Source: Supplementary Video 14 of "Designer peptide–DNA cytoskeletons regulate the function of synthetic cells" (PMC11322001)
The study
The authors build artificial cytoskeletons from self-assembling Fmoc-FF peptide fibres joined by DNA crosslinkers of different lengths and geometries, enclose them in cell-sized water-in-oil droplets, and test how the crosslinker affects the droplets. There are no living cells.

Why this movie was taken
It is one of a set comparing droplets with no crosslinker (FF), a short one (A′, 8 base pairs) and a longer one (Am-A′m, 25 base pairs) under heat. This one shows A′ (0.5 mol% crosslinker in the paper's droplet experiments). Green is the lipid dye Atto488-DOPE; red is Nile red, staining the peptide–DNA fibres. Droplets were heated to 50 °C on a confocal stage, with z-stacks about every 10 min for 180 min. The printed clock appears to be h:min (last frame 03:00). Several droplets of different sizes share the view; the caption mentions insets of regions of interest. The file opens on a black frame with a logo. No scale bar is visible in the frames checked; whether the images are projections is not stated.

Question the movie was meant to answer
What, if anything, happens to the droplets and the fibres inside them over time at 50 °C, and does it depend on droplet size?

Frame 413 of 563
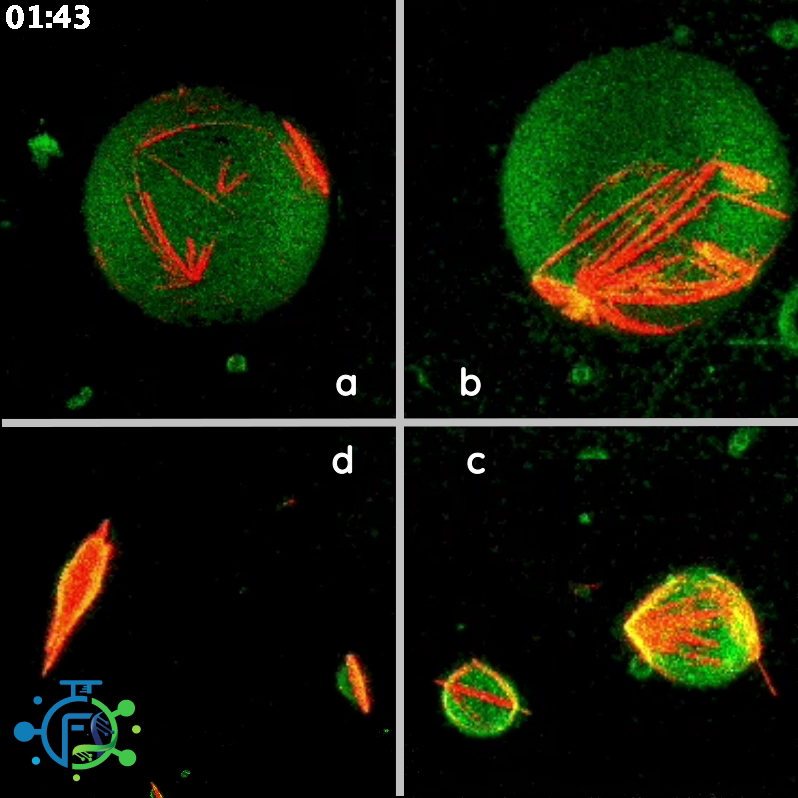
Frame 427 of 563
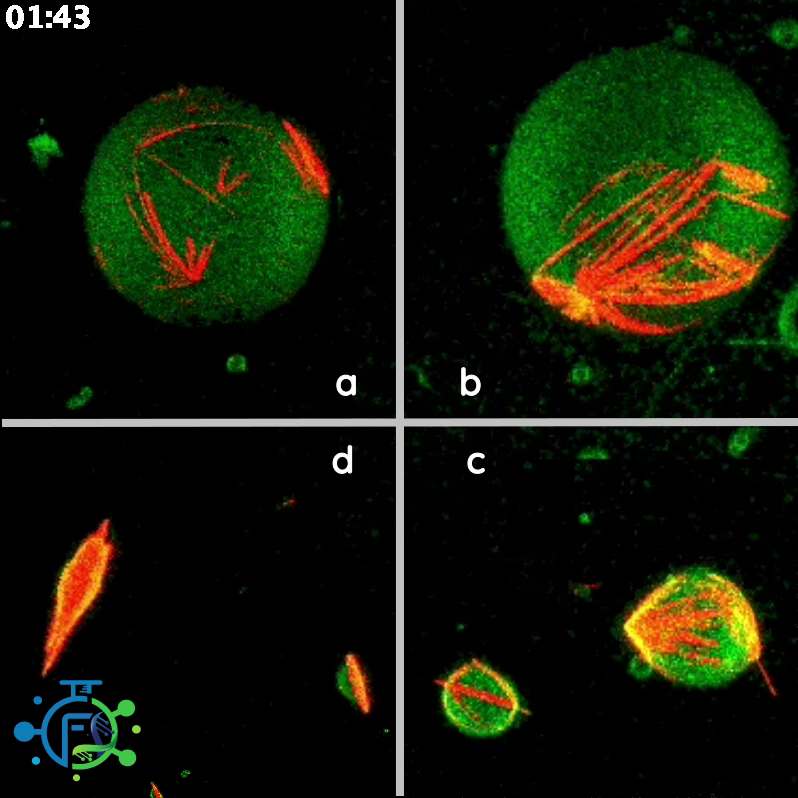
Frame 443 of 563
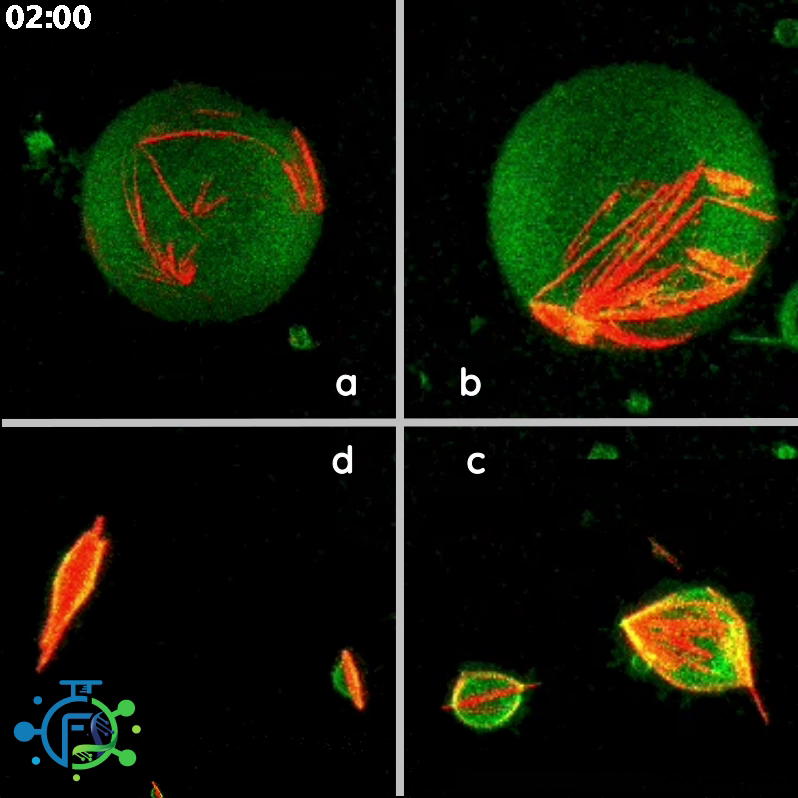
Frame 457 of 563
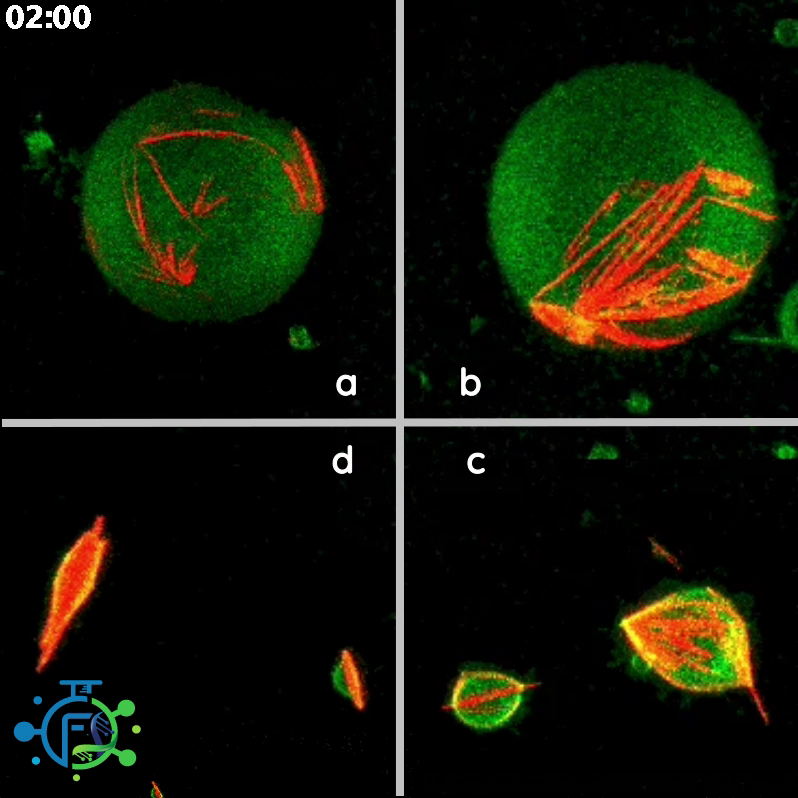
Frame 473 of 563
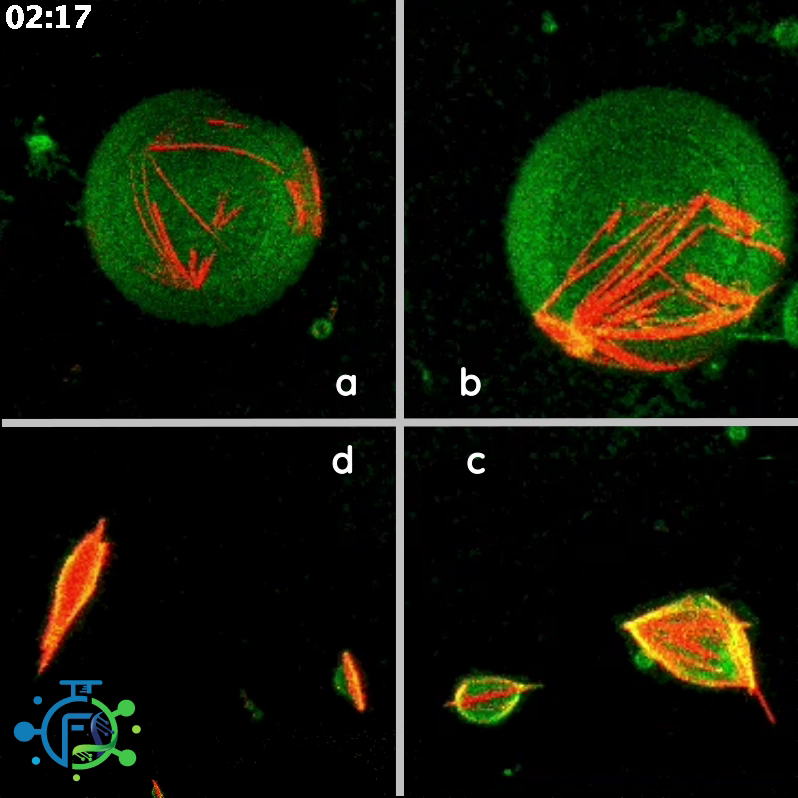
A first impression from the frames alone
Deflating droplet lengthens as its fibre frame opens like a hinge. Seen: from 01:43 to 03:00 the left pole stays almost fixed while the opposite pole and its protruding fibre swing outward. The upper corner widens and sinks toward the line between the poles. The two sides meeting at the corner keep similar lengths, and the outline area keeps falling. Established: interfacial tension favours rounding, and volume loss onto a rigid frame would give flattening at fixed length. Inference: rim bundles probably pivot at a joint near the corner, so volume loss and tension become outward motion of the poles. That would make the network a mechanism rather than a passive strut. Tilt of a flat droplet could mimic part of this in a projection.

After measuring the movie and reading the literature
One shrinking droplet lengthens as its corner opens
In one of four deformed droplets measured in this movie, the outline shrank while the droplet grew about a quarter longer, because two fibre-lined sides kept nearly the same projected length while the corner between them opened from about 90 to 120 degrees.

What cannot be tested comes first. SI Fig. 42 states that these are maximum projections, and no z data, bundle tracing or bleach marks exist here. The motion in the picture can be measured; its cause cannot.

The droplets are water drops in oil, lined by stiff peptide-DNA fibres and held at 50 °C. Of four deformed A' droplets measured, three get thinner at nearly constant length, as if held by a strut: the two blades in d and, after 103 min, the smaller droplet in c. One, the larger droplet in c, does not. From 103 to 180 min its body area falls by about 42%, yet its poles move apart from 137±4 to 177±4 px. The first reader's description is right, and the neighbours exclude rescaling.

The two upper sides sum to 189-206 px, the corner between them opens from 87 to 120 degrees, and it sinks towards the pole line. Fixed sides with the measured angles give the pole distance to within 7 px, though this reuses the same hand-read landmarks. The protrusion keeps its length and direction, and a spur on the right bundle keeps its place from 137 to 171 min. So the right bundle acts nearly as one piece and the left side turns against it. Several numbers go against a simple hinge. The left side is not constant (103, 85, then 94 px). Before 137 min the change could be tilt or flattening; after that, tilt about an axis parallel to the right bundle predicts the wrong motion, but other tilts remain open.

There was also no ready-made joint: at 103-120 min a fibre-free gap lies where the corner will be. It narrows by about 137 min, and most lengthening follows. Interfacial tension on the lower side should pull the poles together (inference), so I favour bent bundles straightening as the droplet shrinks, at about even odds. The earlier droplet was about 145-150 px across, and A' fibres can be long enough. Water loss is inferred from area.

It repeats in 0 of 3 other movies opened. In the FF movie a similar frame closes, 165 to 113 px, while a fibre pokes out; Am-A'm droplets stay near round in the frames viewed. The near-duplicate 02:35 and 02:43 pictures remove one time point.

The paper prints this droplet before and after, plots the average loss of roundness and invokes fibre curvature and bending energy. I did not find the path, angle or shrinkage in it. Actin droplets elongated by the same energy balance are known, as are vesicles deformed by long bundles. This is a single new case of a known kind.

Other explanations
1. Pivot at a joint between rigid bundles (the first reader's reading), about 0.2. For: fixed-side figure within 7 px (not independent); stable spur. Against: a fibre-free gap at 103-120 min where the joint should be; L-C varies by 18 px; right edge slightly curved. May coexist with unbending. Test needed (bleach marks, 3D) cannot be run.

2. Tilt or 3D flattening seen in projection, about 0.2. For: no z data; before 137 min the perpendicular distance of L from C-B falls 103 to 84 px, as tilt or shrinkage would give. Against: L-C shortens overall while L-B grows; after 137 min L moves along C-B (-10±5 to -47±5 px) at roughly constant perpendicular distance (82-90 px), which a tilt about an axis parallel to C-B does not give. Tilt about other axes is not excluded.

3. Bundles slide along each other, about 0.1. For: side sum +8% from its minimum; lower clump near B extends late. Against: corner, spur and tip keep their spacing on the right bundle.

4. Rescaling or drift: rejected by the constant-length neighbours. 

5. New fibre growth: not needed, since protrusion length is constant, but not excluded for the sides.

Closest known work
Nearest: PMC11322001 (source, opened), same droplet, same endpoint and the bending-energy idea. Left as new: only the path in one droplet (gap closes, corner opens, poles separate as area falls).

PMC13039813 (opened): VASP-actin droplets elongate when bundles outgrow the diameter, a balance of surface and bending energy. There filaments grow; here the droplet shrinks. No angular corner in the passages read.

PMC7680900 (opened): straight fascin-actin bundles, some longer than the vesicle diameter, deform vesicles and protrude at both ends; no deflation series in the passages read.

PMC8861019, PMC3148044, PMC12613320: search abstracts only, not opened; related elastocapillary themes.

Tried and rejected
Automatic contour arc lengths: unusable, because the outline takes in the protrusion and an adherent droplet, so values jump. Ascribing the lengthening to the protrusion: it is constant at 34-39 px. Zoom or drift: neighbours constant. Tilt about an axis parallel to the right bundle: wrong direction after 137 min; not rejected before that. Frame-305 scale bar: inconsistent with the zoom. 02:35 and 02:43 as separate points: near-duplicates. Sizes of large droplets: crude thresholds that failed in the first segmentation; the second suggests equivalent diameter 244 to 227 px for a and 293 to 286 for b, a trend only. Not run: 3D reconstruction, bundle tracing, independent second landmark reader.

